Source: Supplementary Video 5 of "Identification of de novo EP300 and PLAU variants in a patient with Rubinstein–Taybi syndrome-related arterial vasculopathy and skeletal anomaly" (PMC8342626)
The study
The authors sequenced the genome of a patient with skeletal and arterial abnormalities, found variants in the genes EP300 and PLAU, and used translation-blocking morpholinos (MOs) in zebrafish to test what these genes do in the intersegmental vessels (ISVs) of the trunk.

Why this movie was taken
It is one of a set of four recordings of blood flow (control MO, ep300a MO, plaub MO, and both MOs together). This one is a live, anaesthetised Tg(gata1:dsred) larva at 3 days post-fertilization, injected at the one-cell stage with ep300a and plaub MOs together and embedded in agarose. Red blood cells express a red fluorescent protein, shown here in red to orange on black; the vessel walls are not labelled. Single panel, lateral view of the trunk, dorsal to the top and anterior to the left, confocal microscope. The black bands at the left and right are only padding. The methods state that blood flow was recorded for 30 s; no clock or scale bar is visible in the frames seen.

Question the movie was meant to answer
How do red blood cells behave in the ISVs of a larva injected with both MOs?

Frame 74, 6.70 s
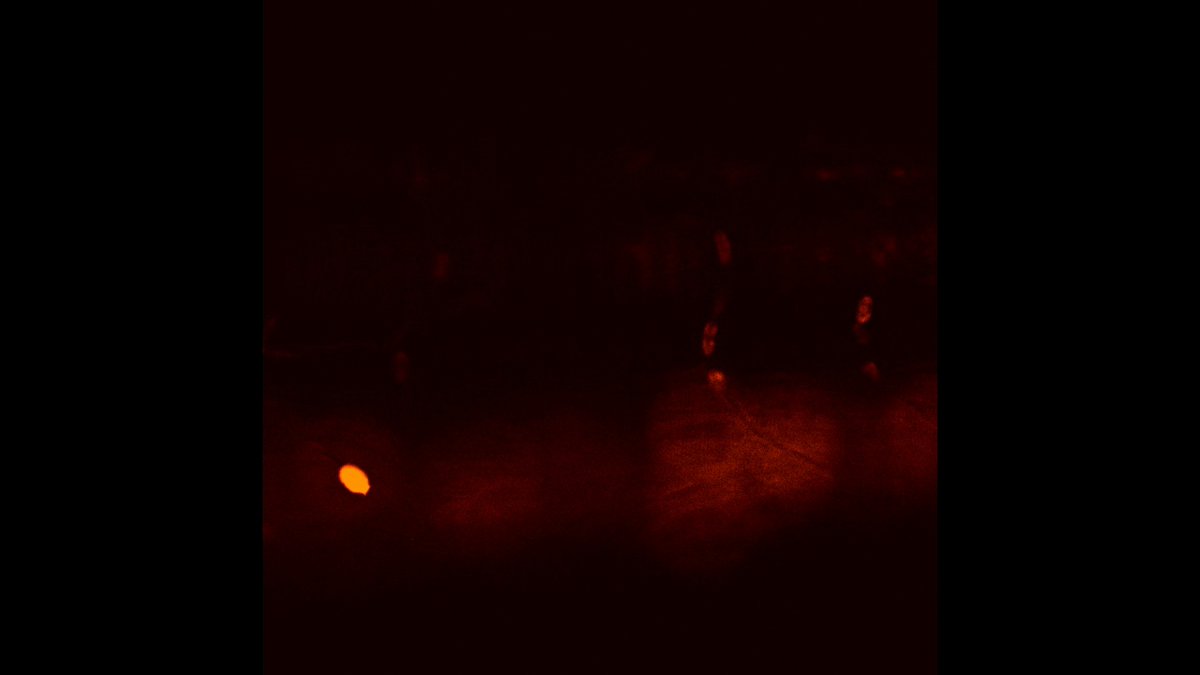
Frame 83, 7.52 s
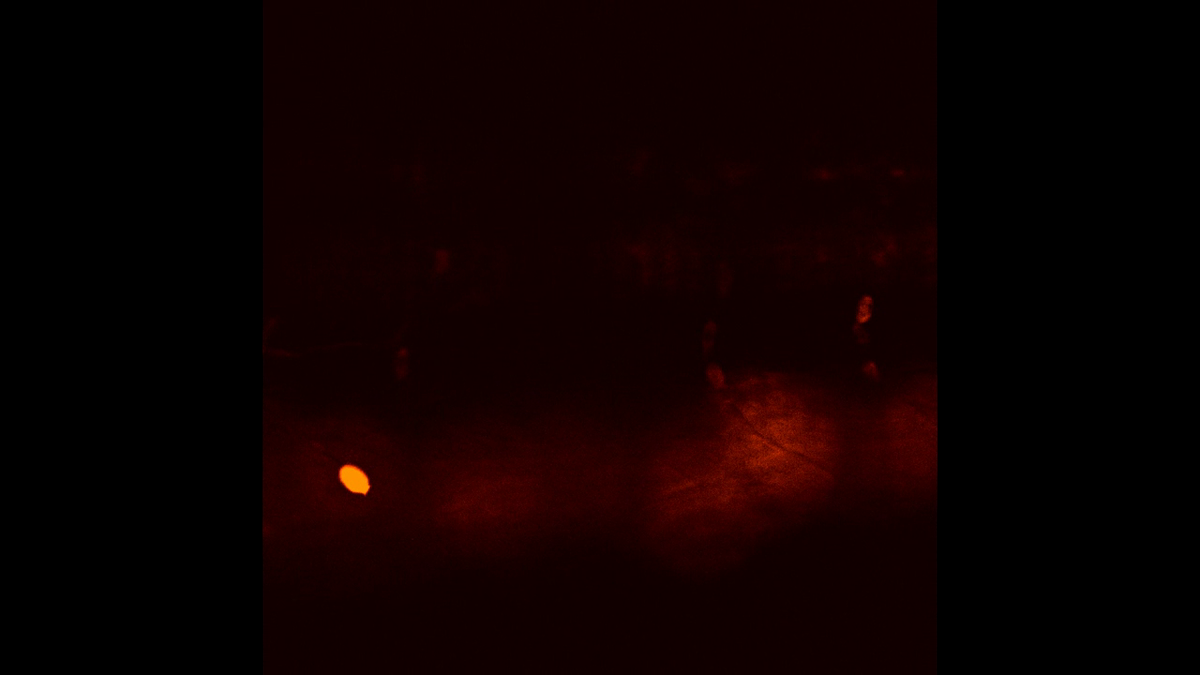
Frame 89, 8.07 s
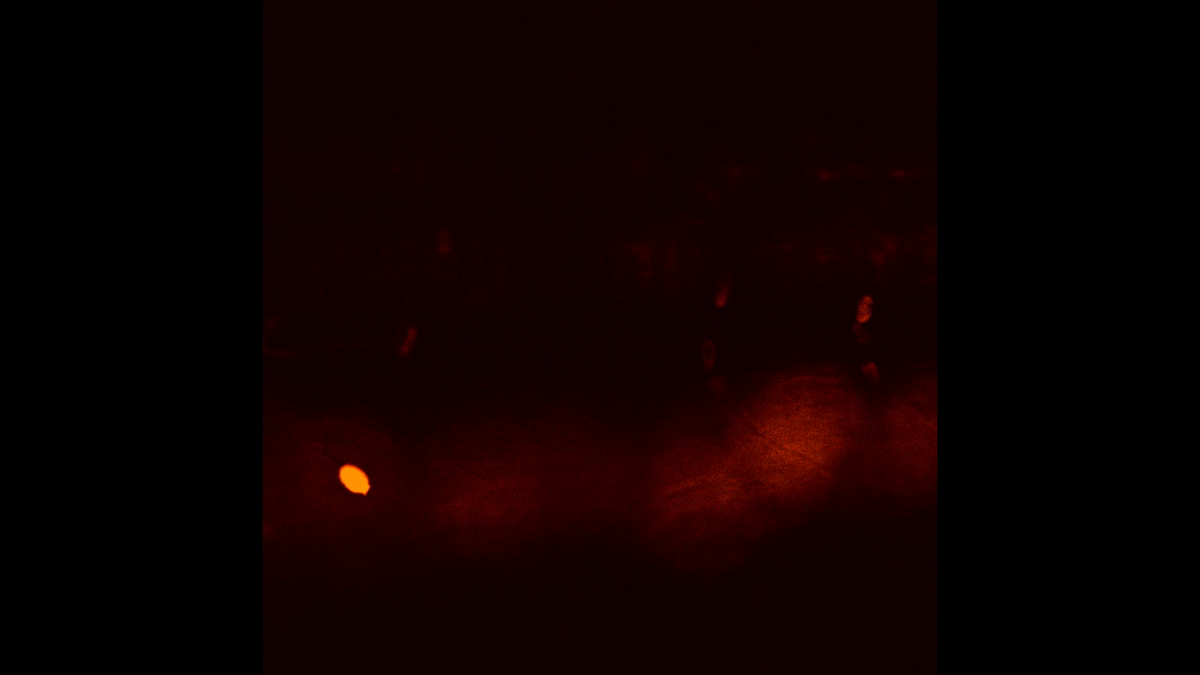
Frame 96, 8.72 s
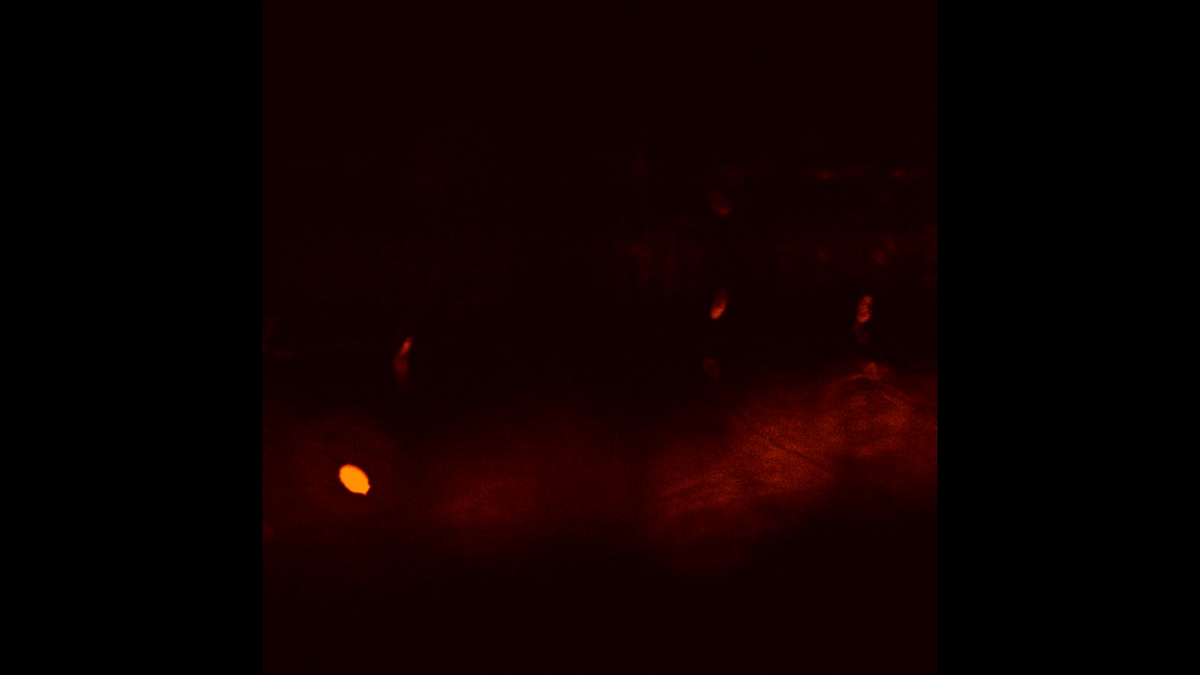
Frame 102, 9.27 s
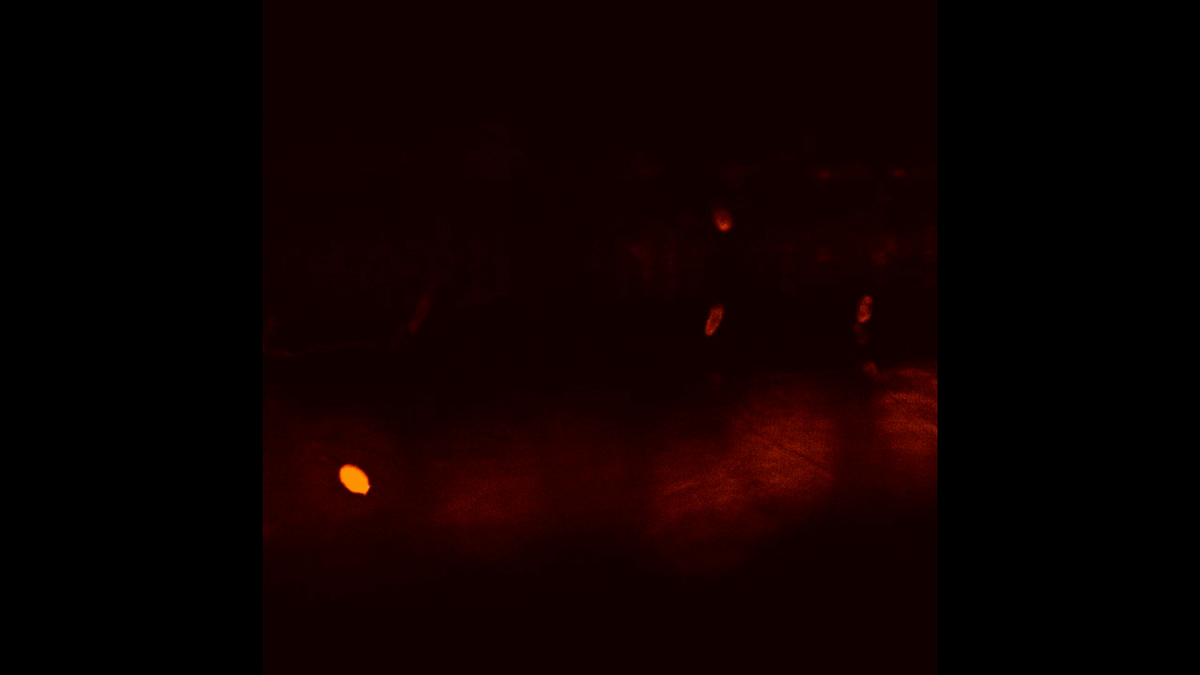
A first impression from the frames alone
Two pauses occur with an erythrocyte sitting at nearly the same place, followed by release. Seen: at 6.7-7.7 s a cell creeps just below the tailward bend and then speeds up through it. From about 15 to 27 s another cell creeps through almost the same level, tilts, narrows into a waisted rod and suddenly leaves. Inference: this looks like slow entry of a deformable cell into a tight spot followed by quick clearance, so the cell could transiently plug its own vessel. Against a fixed constriction, other cells cross this level at several cell lengths per second, and the 4.7-5.5 s pause had no clear cell there. Variable stiffness, cell orientation or transient wall constriction could reconcile these.

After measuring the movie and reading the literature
Blood cells sometimes jam at a vessel bend
In a zebrafish trunk artery, two red blood cells slowed almost to a stop where every measured cell becomes narrower, just at a bend, and shot away once through, while about eight others passed the same place without a long stop.

Limits first: vessel walls are unlabelled, no pressure or plasma tracer was recorded, and there is one larva per condition. Cause and any dependence on the morpholinos are therefore untested.

The first reader was right that two erythrocytes dwell at nearly one place in the anterior intersegmental artery and are then released. One halts at about 6.2 s and leaves at 7.8 s; the other halts at 15.2 s and leaves at 27 s. The long one creeps at 1.5 px/s, against 78-95 px/s in free flow. About eight other tracked cells pass the same place within a second, so only two of ten jam.

What the stills could not show is that the cells narrow at a fixed place. Their width falls from 12-13 px to 7-8 px at arc position 203, and this step stays put while the second cell is drawn through it for twelve seconds. Freely passing cells narrow there too, so the feature belongs to the vessel; whether it is a smaller lumen or an oval one that turns cells edge-on cannot be told. Each pause begins when the cell's front reaches the step and ends when its rear has cleared it. In the first pause a cell further on stops and restarts at the same frames; in the second none is visible to test this.

The best evidence for a local cause is in the plaub movie. One of two arteries there slows three times with a wide cell at the same bend. During the longest stop the neighbouring artery and the vein run unchanged. No vessel in the control or ep300a movies met the stall test (0 of 8), but denser, faster flow weakens that comparison.

Several results speak against a simple plug. The stall at 4.7-5.7 s has no cell at the bend, and that at 0-2 s is ambiguous; a dorsal sticking point is possible. The vein in this larva also slowed during the long pause, so low driving pressure may have contributed. Width did not predict dwell here (p=0.37), and a similarly narrow plaub artery never stalls. I hold plugging at about 65%.

The paper marks this very cell in Fig. 7D as slowly circulating and plots mean flow activity. I found no neck, stop-go pattern or release in it. Occlusion of zebrafish segmental arteries by red cells, and their ventral narrowing as a barrier, are published (PMC5747476, PMC10721208). This is a well-resolved new case of a known kind.

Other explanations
1) Low or fluctuating driving pressure, the cell merely marking the stop or being unable to squeeze through because of it: ~18%. For: vein slower in pause 2, the 4.7-5.7 s stall without a cell at the bend. Against: vein not stopped, normal (39.9 px/s) in pause 1; plaub neighbours unchanged.
2) Plug elsewhere (dorsal arc ~35-65 or beyond): ~10% for these two pauses, the better reading for 4.7-5.7 s and possible for 0-2.0 s. A cell beyond the visible or focal range cannot be excluded.
3) Transient wall contraction or bulge: ~5%, not excluded; the width step is at one place before, between and after the pauses.
4) Adhesion: ~2% as sole cause; steady advance with reshaping argues against, contribution possible.
5) Flattened cell turning edge-on in an oval lumen: explains the width step without a smaller lumen area; not excluded and compatible with slow passage.
6) Cardiac arrest, drift, frame repeats, focus: rejected.

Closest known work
Nearest opened: PMC5747476 (passages): in zebrafish trunk, segmental arteries and red cells are both ~6 um and cells occlude the vessel and slow it. Same: a cell raises its own vessel's resistance. Differs: average resistance per cell; no multi-second plug at a fixed place in the passages read.
Opened: PMC10721208 (passages): ISV lumens narrow at 'seemingly predestined locations', ventral narrowing of arterial ISVs is a 'constriction barrier' to red-cell entry at 2 dpf. Same: location and effect. Differs: simulation and mean flow in wild type.
Not opened, abstracts in search only: PMC5841101 (simulated red cells take longer through tighter constrictions); PMC13334891, PMC12340613, PMC10495839 (transient capillary stalling).
Left as new: single-cell records of entry, multi-second dwell and release at one place in arterial ISVs of two morphant larvae.

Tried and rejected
Heart stop (other vessels keep flowing). Waist as only the dark mid-cell band: the band moves with the cell, the width step stays. Cell width as predictor of dwell: main r=0.30, p=0.37 (11 tracks, one cell split in two); plaub x415 r=0.63, p=0.0009, but saturated bright cells inflate width; plaub x270 r=-0.04. Tracker mislinked cells in the plaub movie, replaced by a bright-threshold run. Heartbeat wiggle of the stalled cell: no clear peak at 10.9 fps, uninformative. Horizontal line as a perfused branch: no moving cells. Automated stall test finds the known stalls in main, and one of three slow passages in plaub x415, so it misses short creeps.

